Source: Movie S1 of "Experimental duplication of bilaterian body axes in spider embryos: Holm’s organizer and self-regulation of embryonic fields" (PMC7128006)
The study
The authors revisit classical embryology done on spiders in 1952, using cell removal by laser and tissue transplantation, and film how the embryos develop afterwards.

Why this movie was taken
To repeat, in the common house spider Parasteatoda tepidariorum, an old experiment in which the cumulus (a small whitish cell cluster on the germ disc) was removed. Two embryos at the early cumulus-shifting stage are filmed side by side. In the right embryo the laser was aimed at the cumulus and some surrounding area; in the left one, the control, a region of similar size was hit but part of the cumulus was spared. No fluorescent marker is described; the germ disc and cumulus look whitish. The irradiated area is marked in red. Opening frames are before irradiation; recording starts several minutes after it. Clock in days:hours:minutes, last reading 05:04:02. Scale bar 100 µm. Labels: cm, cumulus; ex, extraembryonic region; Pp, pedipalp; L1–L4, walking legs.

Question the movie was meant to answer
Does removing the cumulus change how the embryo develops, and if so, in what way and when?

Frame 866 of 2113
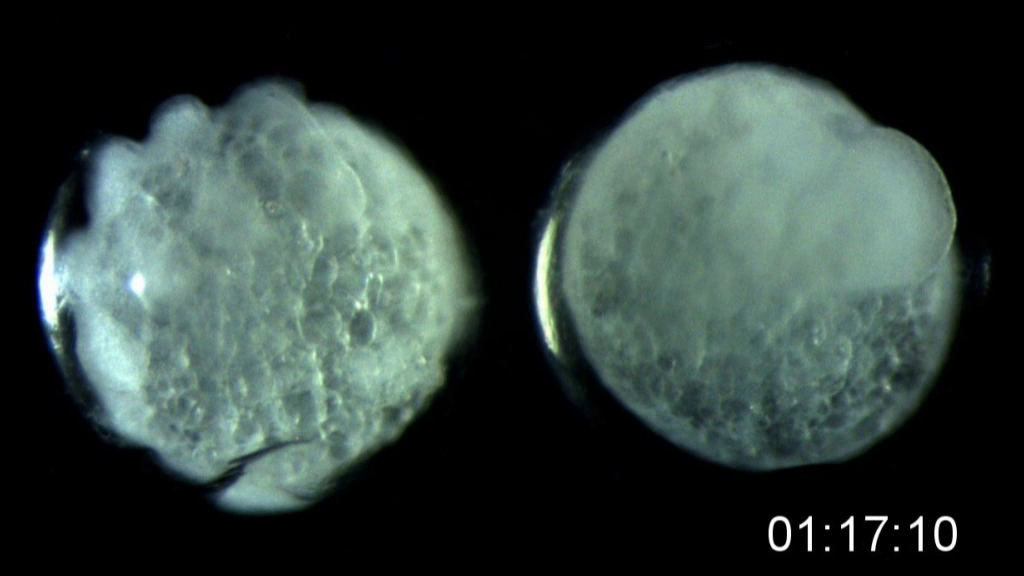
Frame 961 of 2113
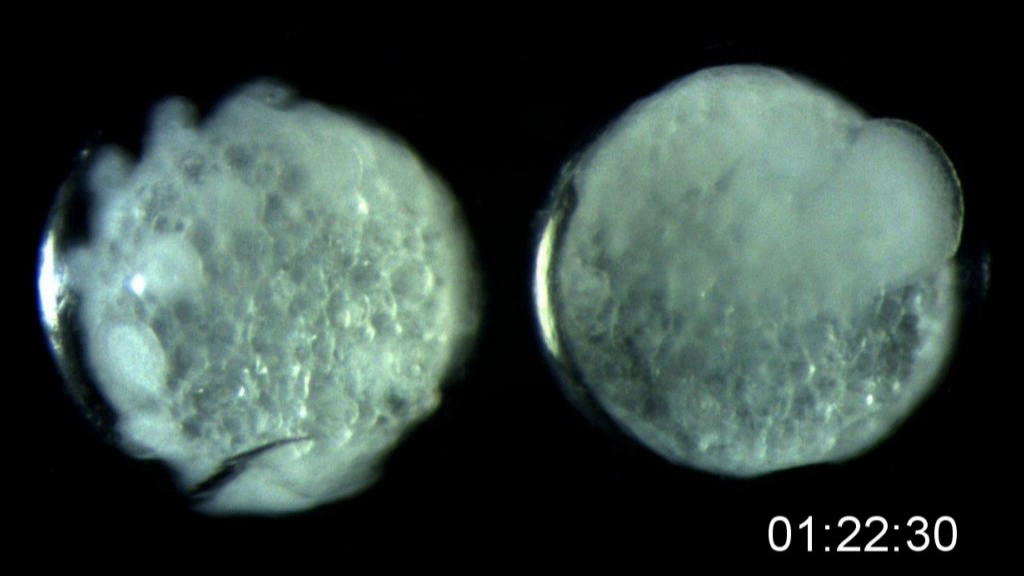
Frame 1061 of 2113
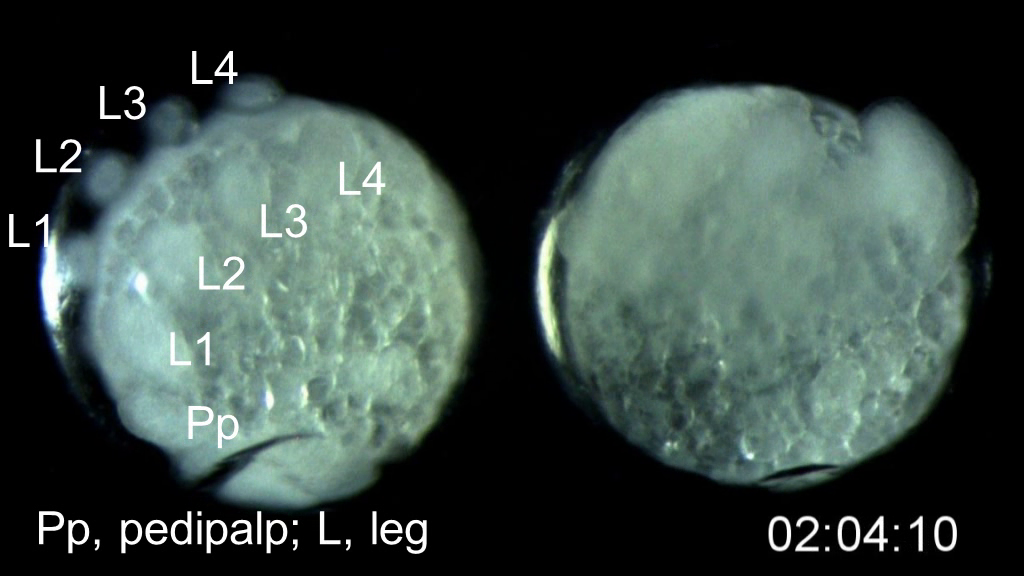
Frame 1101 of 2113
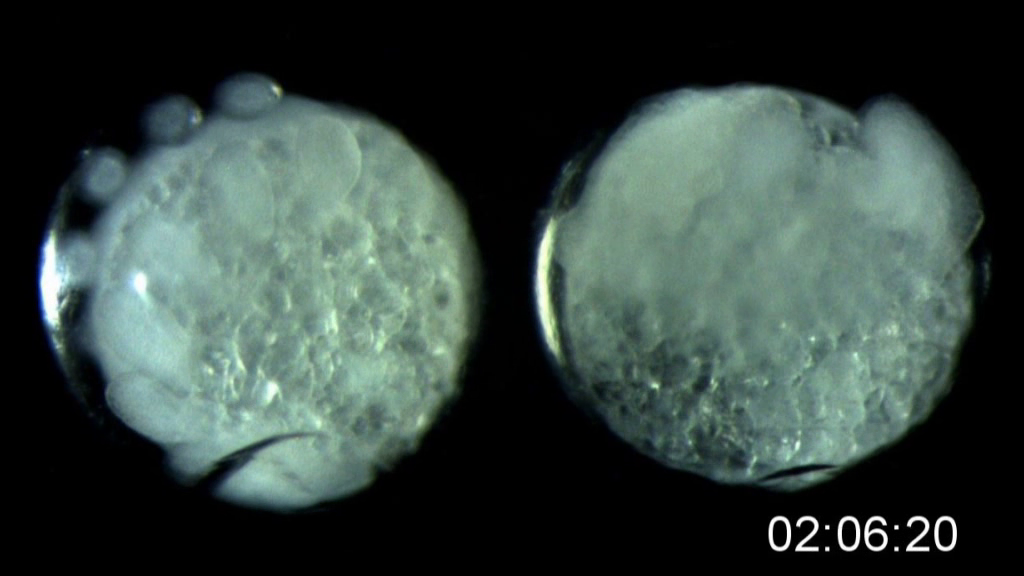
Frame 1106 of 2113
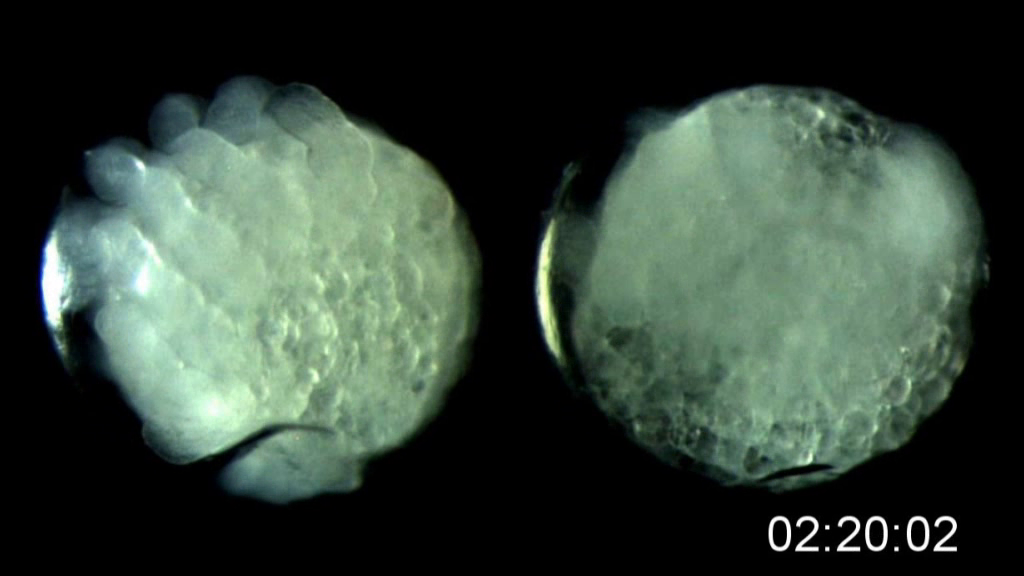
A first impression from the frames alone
The protruding posterior lobe flattens over the same interval in which limb outgrowths first appear. The lobe bulges strongly at frames 961-1101. After the recording gap it is blunt and merges into the outline, while translucent outgrowths have appeared on the side away from it. In Ets4-depleted embryos a posterior tube folds back onto the yolk before some embryos regain an axis. A similar collapse could be the event that breaks symmetry here. This is a guess because about 14 h are missing and turning could hide the lobe.

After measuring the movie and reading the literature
Tail bulge blunts after symmetry has already broken
In the one filmed spider embryo whose cumulus was destroyed, the bulging tail end looks blunter after a recording gap in which clear limbs also appeared, but the embryo was already lopsided at least a day earlier, so this change cannot be what first broke its symmetry.

What decides the mechanism was not filmed: 13 h 42 min are missing, only one embryo was ablated in the movie, and no cells are labelled. Whether the lobe folds, spreads or turns is untested.

A spider embryo begins as a radially symmetric disc. The cumulus moves off centre and a yolk-covered dorsal field opens, giving a back and a belly. In Movie S1 the right embryo lost its cumulus. The first reader saw its posterior lobe flatten as limbs appeared, and guessed that collapse broke symmetry.

The observation is partly right. At frames 961-1101 the lobe stands behind a deep notch; at 1105 the notch is shallower and translucent outgrowths are present. The amount depends on method: notch area falls 1439 to 694 pixels in one segmentation, but only 1481 to 1090, then varies between 612 and 1267, in another. Lobe height hardly changes, 236 to 234 or 233 to 228 pixels. The neighbouring shoulder had been sinking, and yolk cells opening in the notch, before the gap. Possible limb bulges also precede it.

The interpretation fails on timing, in 1 of 1 ablated embryo. A granular yolk field opens on the lower flank at about frames 601-661. If the embryo were still radial, equal sectors on either side of the lobe axis should change together. They do not: the lower/upper granularity ratio rises from about 2.2 at frame 441 to 3.6-4.1 at 661 and 4.3-6.0 at 801, for all five axes tried. The baseline is biased and the ratio falls later, so it marks onset only. The authors label the same field at 01:12 and 02:00 in Fig. 2H-I. Asymmetry therefore leads the blunting by 24-38 h.

Delayed ordinary remodelling is the likeliest account, but it is inferred and only 1 of 2 controls supports it. The spared embryo's caudal lobe bulges, looks flush, then limbs bud; the untreated embryo in Movie S3 shows no measurable bulge at all. The ablated lobe may therefore be abnormally large as well as late.

The nearest published result is Ets4 knockdown, where a posterior tube folds back onto the yolk and an axis returns. No fold is seen here; a later, finishing fold or a wound effect at the debris beside the notch is not excluded. What remains new is a description in one embryo, and the proposed causal role is contradicted by earlier frames. I score it low.

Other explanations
1. Lobe collapse is the first symmetry-breaking event (first reader's idea), about 2-3%. For: the Ets4 precedent. Against: yolk field at least 24 h earlier.
2. A fold onto the yolk occurring after asymmetry, as a contributor, about 15%. For: lobe merges with the yolk surface. Against: no fold filmed, radius nearly constant, lobe stays in place. Untestable in the gap.
3. View change as main cause, about 10%. For: the halves shift at the splice and the embryo clearly turns later (frames 1929-2109). Against: lobe and lower yolk field keep about the same places at 1101 and 1105.
4. Colour/threshold artefact as main cause, about 5%. For: the size of the notch loss depends on segmentation (52% in a check, 26%). Against: the difference is visible by eye at several gains.
5. Laser wound: the debris asterisk sits at the notch (Fig. 2G-I), so the second yolk window there may be healing or loss of tissue. Not excluded, not scored as exclusive.
6. The early asymmetry is only a tilted view of a radial embryo: about 5%. For: the baseline bias. Against: ratio rises about 2.5-fold from 441 to 801 (axis 23: 2.18 to 5.70) and the authors independently mark ex.

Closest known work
Nearest: PMC5574703 (Ets4 RNAi, opened). Fig. 2 suppl. 1G: a posterior tube elongates, folds back onto the yolk and re-establishes a DV axis during stages 8-9; 71% recovery in one cocoon (n = 66). Same: a radial embryo without cumulus function, posterior outgrowth, recovery. Different: gene knockdown, an explicit fold; here a broad lobe, asymmetry visible before it blunts, no fold filmed.
PMC7128006 (source, opened): same embryo; delayed asymmetry and recovery reported, lobe blunting not.
PMC7128004 (tarantula, passages opened): normal changes of caudal lobe and segment addition zone; another species, no ablation.
PMC9574639: search result only, not opened.
LEFT AS NEW: only a description, in one embryo, that the lobe outlasts the onset of asymmetry and blunts near limb stage.

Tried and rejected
Brightness asymmetry as an onset clock: fixed bias of about 0.6 from frame 321. Whitish-tissue centroid: mixes lobe and germ band. Upper-left radius: contaminated by the meniscus reflection, so limb onset was judged by eye. Hull depth with normalised thresholds: noisy after the gap, and at 1105 it moved against flattening. Silhouette defect in controls: supports bulge loss in the spared embryo with caveats, and fails to find a bulge in untreated S3. Texture spike at frames 401-421 on the right embryo: transient and not used. Movie S2 gave no comparable lobe. Searches found nothing closer than the source and the Ets4 paper. An earlier statement that asymmetry leads by 28-42 h was narrowed to 24-38 h after the mirror test.

